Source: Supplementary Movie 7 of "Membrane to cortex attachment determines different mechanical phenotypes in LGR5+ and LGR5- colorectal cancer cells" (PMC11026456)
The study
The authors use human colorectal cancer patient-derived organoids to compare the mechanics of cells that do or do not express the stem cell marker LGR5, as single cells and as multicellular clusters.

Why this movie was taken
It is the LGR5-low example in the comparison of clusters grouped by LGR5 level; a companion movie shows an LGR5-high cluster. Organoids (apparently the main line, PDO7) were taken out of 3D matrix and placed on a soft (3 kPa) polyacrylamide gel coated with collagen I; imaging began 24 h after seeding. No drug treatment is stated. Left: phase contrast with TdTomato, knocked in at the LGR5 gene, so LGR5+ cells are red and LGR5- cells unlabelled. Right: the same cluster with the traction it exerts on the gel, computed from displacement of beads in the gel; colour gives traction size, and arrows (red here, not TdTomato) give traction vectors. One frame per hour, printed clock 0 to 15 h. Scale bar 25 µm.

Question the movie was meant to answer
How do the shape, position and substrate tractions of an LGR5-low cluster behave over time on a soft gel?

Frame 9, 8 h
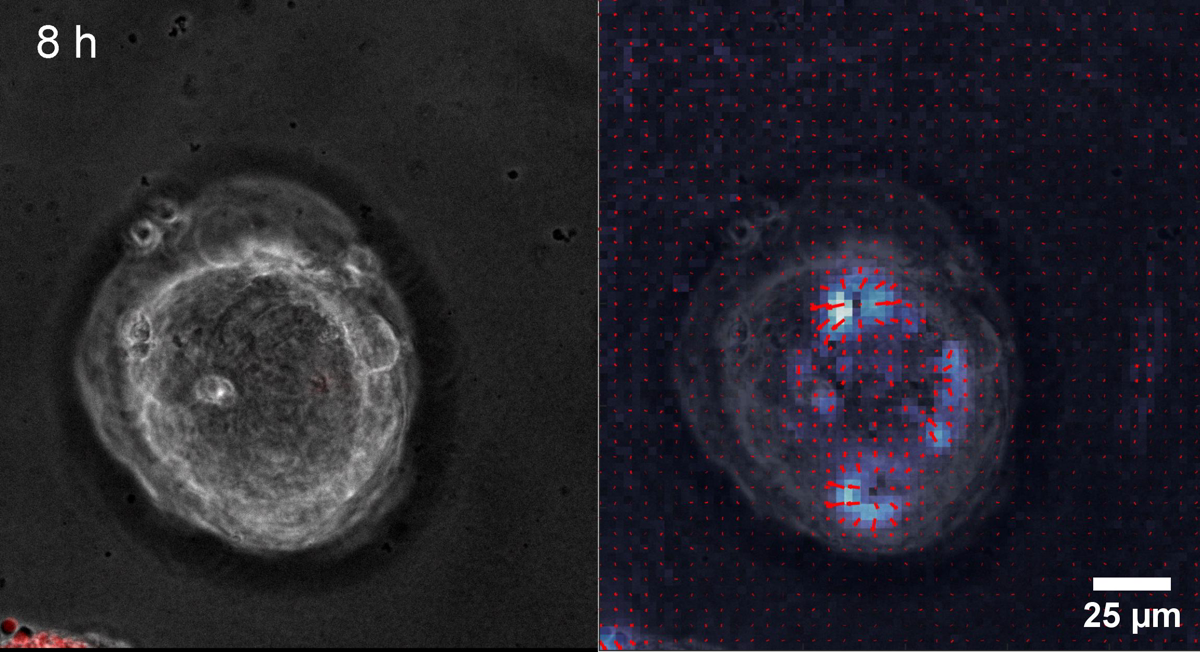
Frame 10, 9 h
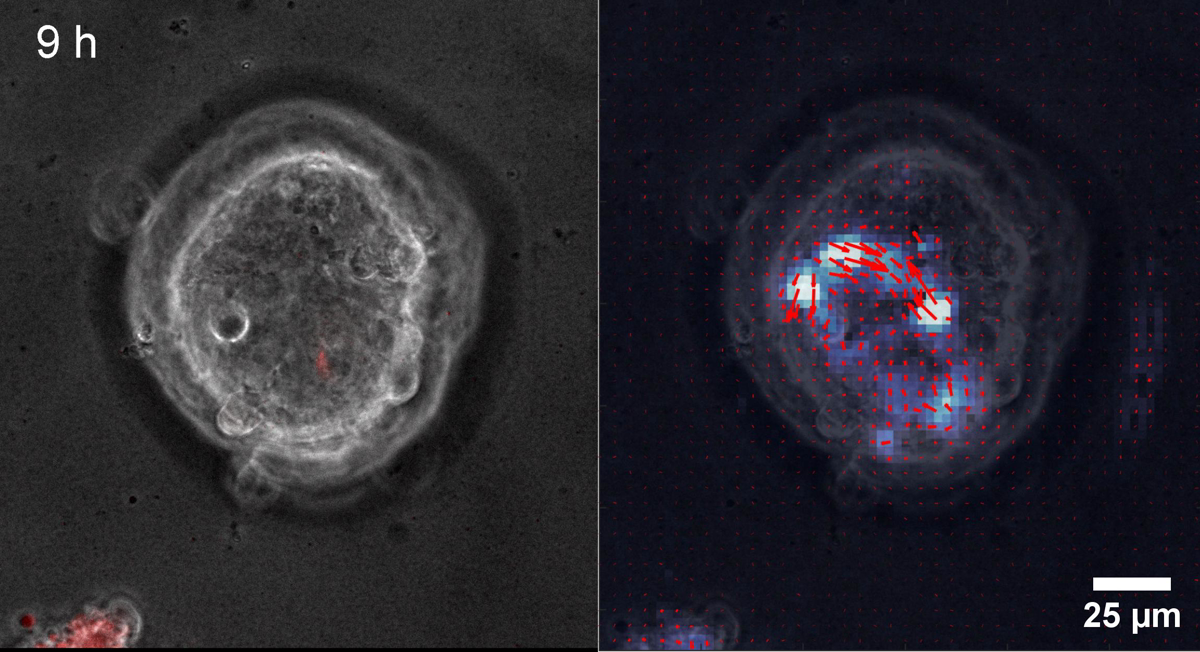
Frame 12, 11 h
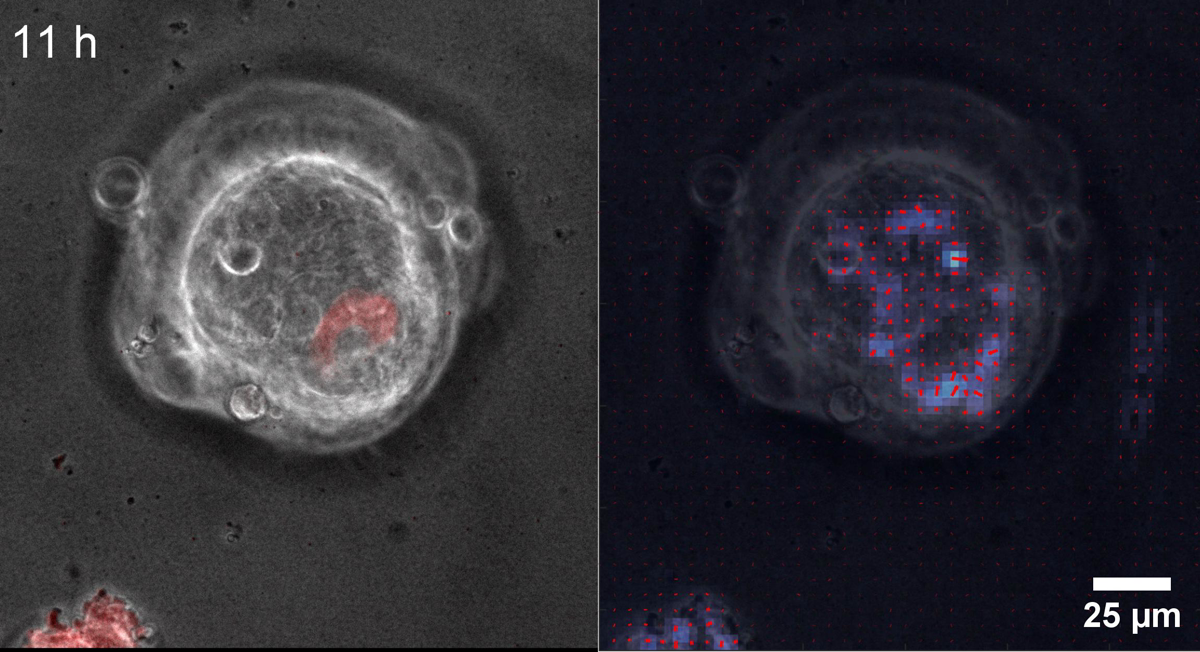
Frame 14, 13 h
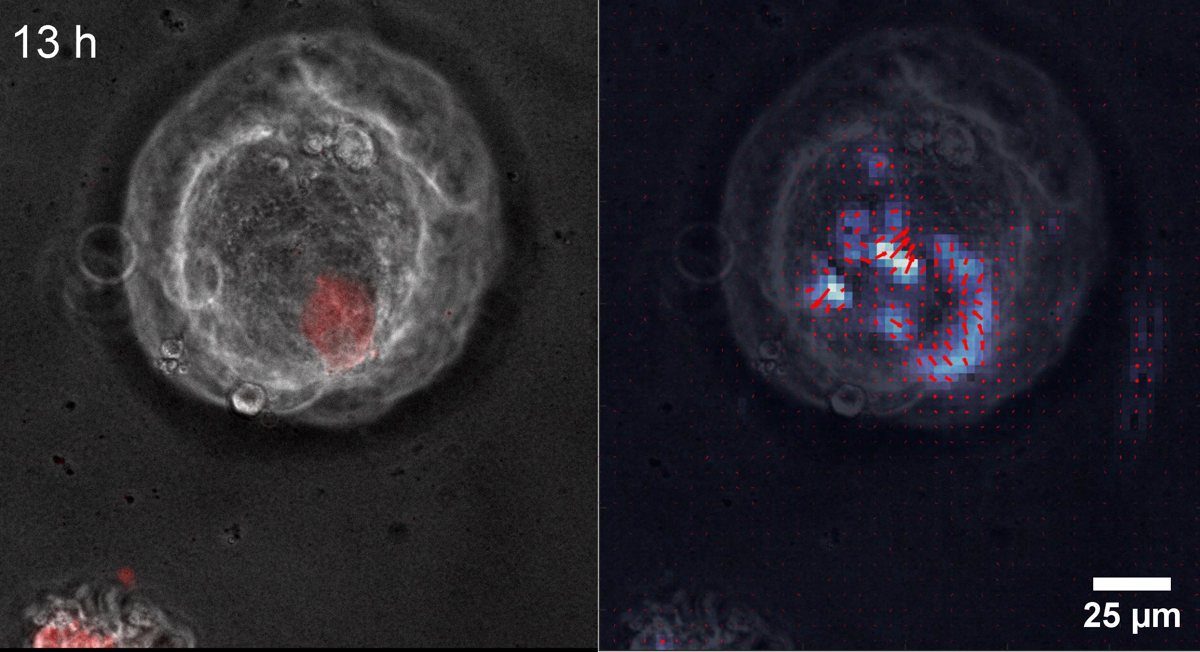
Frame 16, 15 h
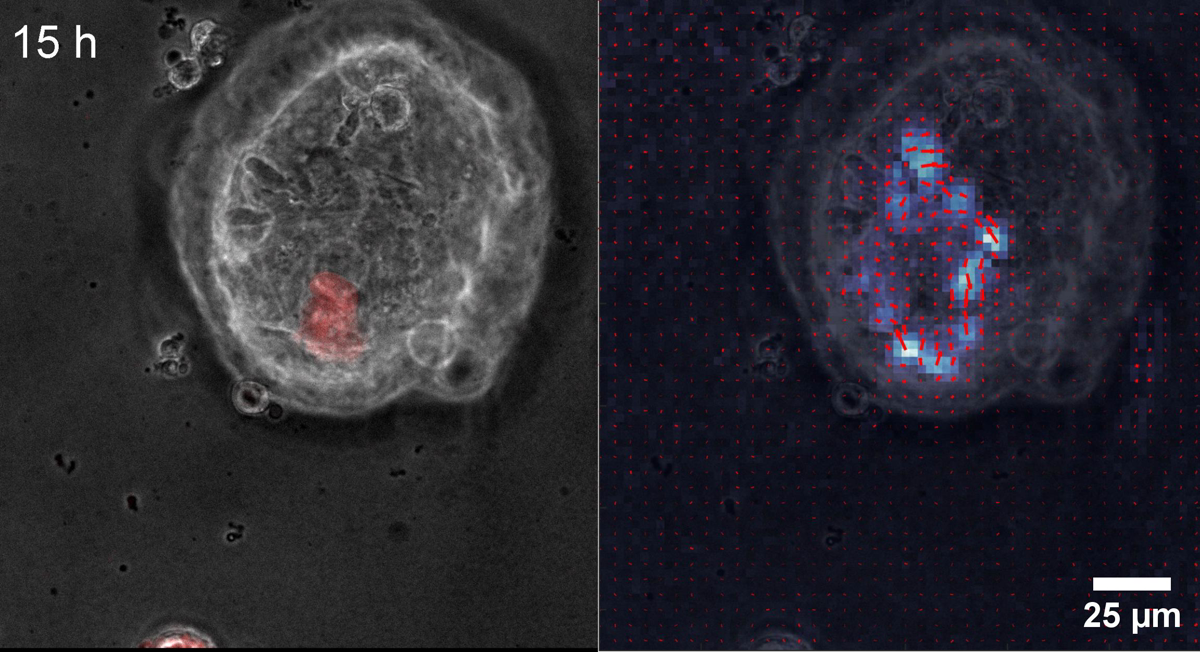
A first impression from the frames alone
A hollow traction ring of about one cell's size sits under the single LGR5-reporter-positive cell and stays with it. Seen: from 11 to 15 h low-traction gel lies under or beside the middle of the labelled cell, with higher traction around its rim (clearest at 13 h) and a strong peak at its foot at 14 h. The cell moves less than about 10 µm over the gel while the body shifts about 30 µm, and it stretches toward the retreating margin before shortening. A moderate grip was already near this site at 8-10 h, before the label was large. Inference: the one visible LGR5+ cell may act as a rear tether or anchor in a cluster otherwise held by short-lived grips. The cell may also simply have settled onto an older grip made by neighbours. One LGR5+ cell altering the mechanics of a mostly LGR5-low cluster is not covered by comparing clusters by average LGR5 level.

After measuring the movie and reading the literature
One stem-marker cell sits over a traction ring
In one moving tumour-cell cluster made mostly of cells lacking a stem-cell marker, the one visible marked cell sat over a ring of pulling force about its own size in the last 3 of the 5 hourly frames examined; gripping there began before the cell was fully in view, and rings also occurred under unmarked cells, so the movie cannot show that the marked cell makes the ring or holds the cluster back.

The deciding tests cannot be run here: comparing many labelled and unlabelled basal cells, imaging contact with the gel, and ablation. This report rests on one labelled cell in one cluster.

Clusters of colorectal tumour cells were placed on a soft gel, and the movie pairs their shape and LGR5 reporter with traction. In this LGR5-low cluster one reporter-positive cell becomes visible late. The first reader saw a hollow traction ring beneath it from 11 to 15 h and suggested a rear anchor.

The ring is real in 3 of the 5 frames, and less exclusive than claimed. Using relative traction from the display colours, rim minus core is 8 and 13 grey levels at 11 and 12 h, which other places readily match, then 46, 36 and 32 at 13, 14 and 15 h. Depth-matched unlabelled sites in the first nine frames match 13 h in 0 of 36 trials, 14 h in 1 and 15 h in 7. The ring is clearly closed only at 13 h. Rings without a labelled cell occur at 4, 9 and 10 h, and the 9 h one exceeds the labelled site's at 14 and 15 h. Held for three frames at one gel site, the 13-15 h ring is the strongest in the movie, 37-45 against at most about 33. That is 1 of 14 overlapping windows, and the late windows just before it are no better than those without the label.

The cell moved about 9 µm over 12-15 h, and the cluster at least 24 µm over 11-15 h. Panels are aligned and the background is steady.

Cause is untested. The spot was gripped at 9-10 h, when the label was a sliver of 45-169 µm2. The ring is fixed to the gel and sits about 5 µm from the label centre. The label grows from crescent to annulus to solid patch, after a faint blur. I infer that a cell came down to the gel or into focus. It may have pulled as it arrived, or settled on neighbours' grip. The cluster kept moving, so tethering is not shown.

The paper shows this cluster in Fig. 3b but discusses only averages. Its Fig. 1i shows a hollow ring under an isolated LGR5-negative cell and a two-ended pattern under a positive one, so a ring is not a stem-cell signature. Per-cell traction and anchoring in mosaic clusters are known (PMC4300730). What is left is one example of co-location. I judge the observation partly confirmed and the anchor reading undecided.

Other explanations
1) Grip made by neighbours or the contact edge, with the labelled cell settling on it: about 35%. For: traction 45-49 at the site at 9-10 h with label only 45-169 µm2; f10-12 ring about 12 µm away; gel-fixed ring and unlabelled rings in f5, f10, f11. Against: depth-matched sites rarely match f14-15; earlier three-frame rings are weaker.
2) Chance alignment in a patchy, coarse map: about 15% for f14-16. For: one cell, three linked frames, 1 of 14 windows, 7/36 for f16. Against: f14 and f15 at 0/36 and 1/36. It is the likely account of f12-13 (32/36 each).
3) Display, drift or splice artefact: <5%. Panels registered and background steady; colour scaling and saturation limit amplitude but do not make a hollow.
4) The LGR5+ cell is a rear anchor slowing the cluster: about 12%, a subset of the best explanation. For: slow cell, elongation, foot peak at 14 h. Against: the cluster kept moving, and nothing was perturbed.

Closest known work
PMC11026456 (source, opened): same cells; hollow ring under an isolated LGR5- cell; LGR5-high clusters pull harder and move slower. Differs: no analysis of one LGR5+ cell inside an LGR5-low cluster.
PMC4300730 (Ng 2014, passages opened; nearest other paper): per-cell traction in mosaic epithelial clusters, and cell anchorage intercepting force transmission. Same: one cell's grip can differ from its neighbours'. Differs: knock-down mosaics in small clusters, no LGR5 state or rear tether.
PMC12822358 (passages opened): traction at internal cell-cell junctions in epithelial-like neural crest clusters. Differs: no single labelled cell or stem state.
PMC8786814 and PMC12442610 (search entries only): wetting model and assay of cell groups.
Left as new: one example, n = 1, of a reporter-positive cell lying over a cell-sized ring in an LGR5-low cluster. Nine searches found no report of an LGR5+ cell anchoring a cluster; this is a limited negative.

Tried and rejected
Ring at 11-12 h: not above placements elsewhere. Rings only under the label: rejected by f5, f10, f11. Ring following the cell outline: not supported. Lasting ring across 11-14 h: not found; windows f11-13 to f13-15 score 16-25 with small tolerance. Drift or misregistration: rejected; a few drift values failed where cluster or debris probably entered the band and were ignored. Cluster segmentation is cropped at the top from f14, so body shift is a lower bound. The f8 footprint in a check was mis-segmented (1412 µm2) and is in the f1-9 null. The share of traction near the label (29-46%) was not used, since that zone is also a large part of the contact area. The first script failed on import.

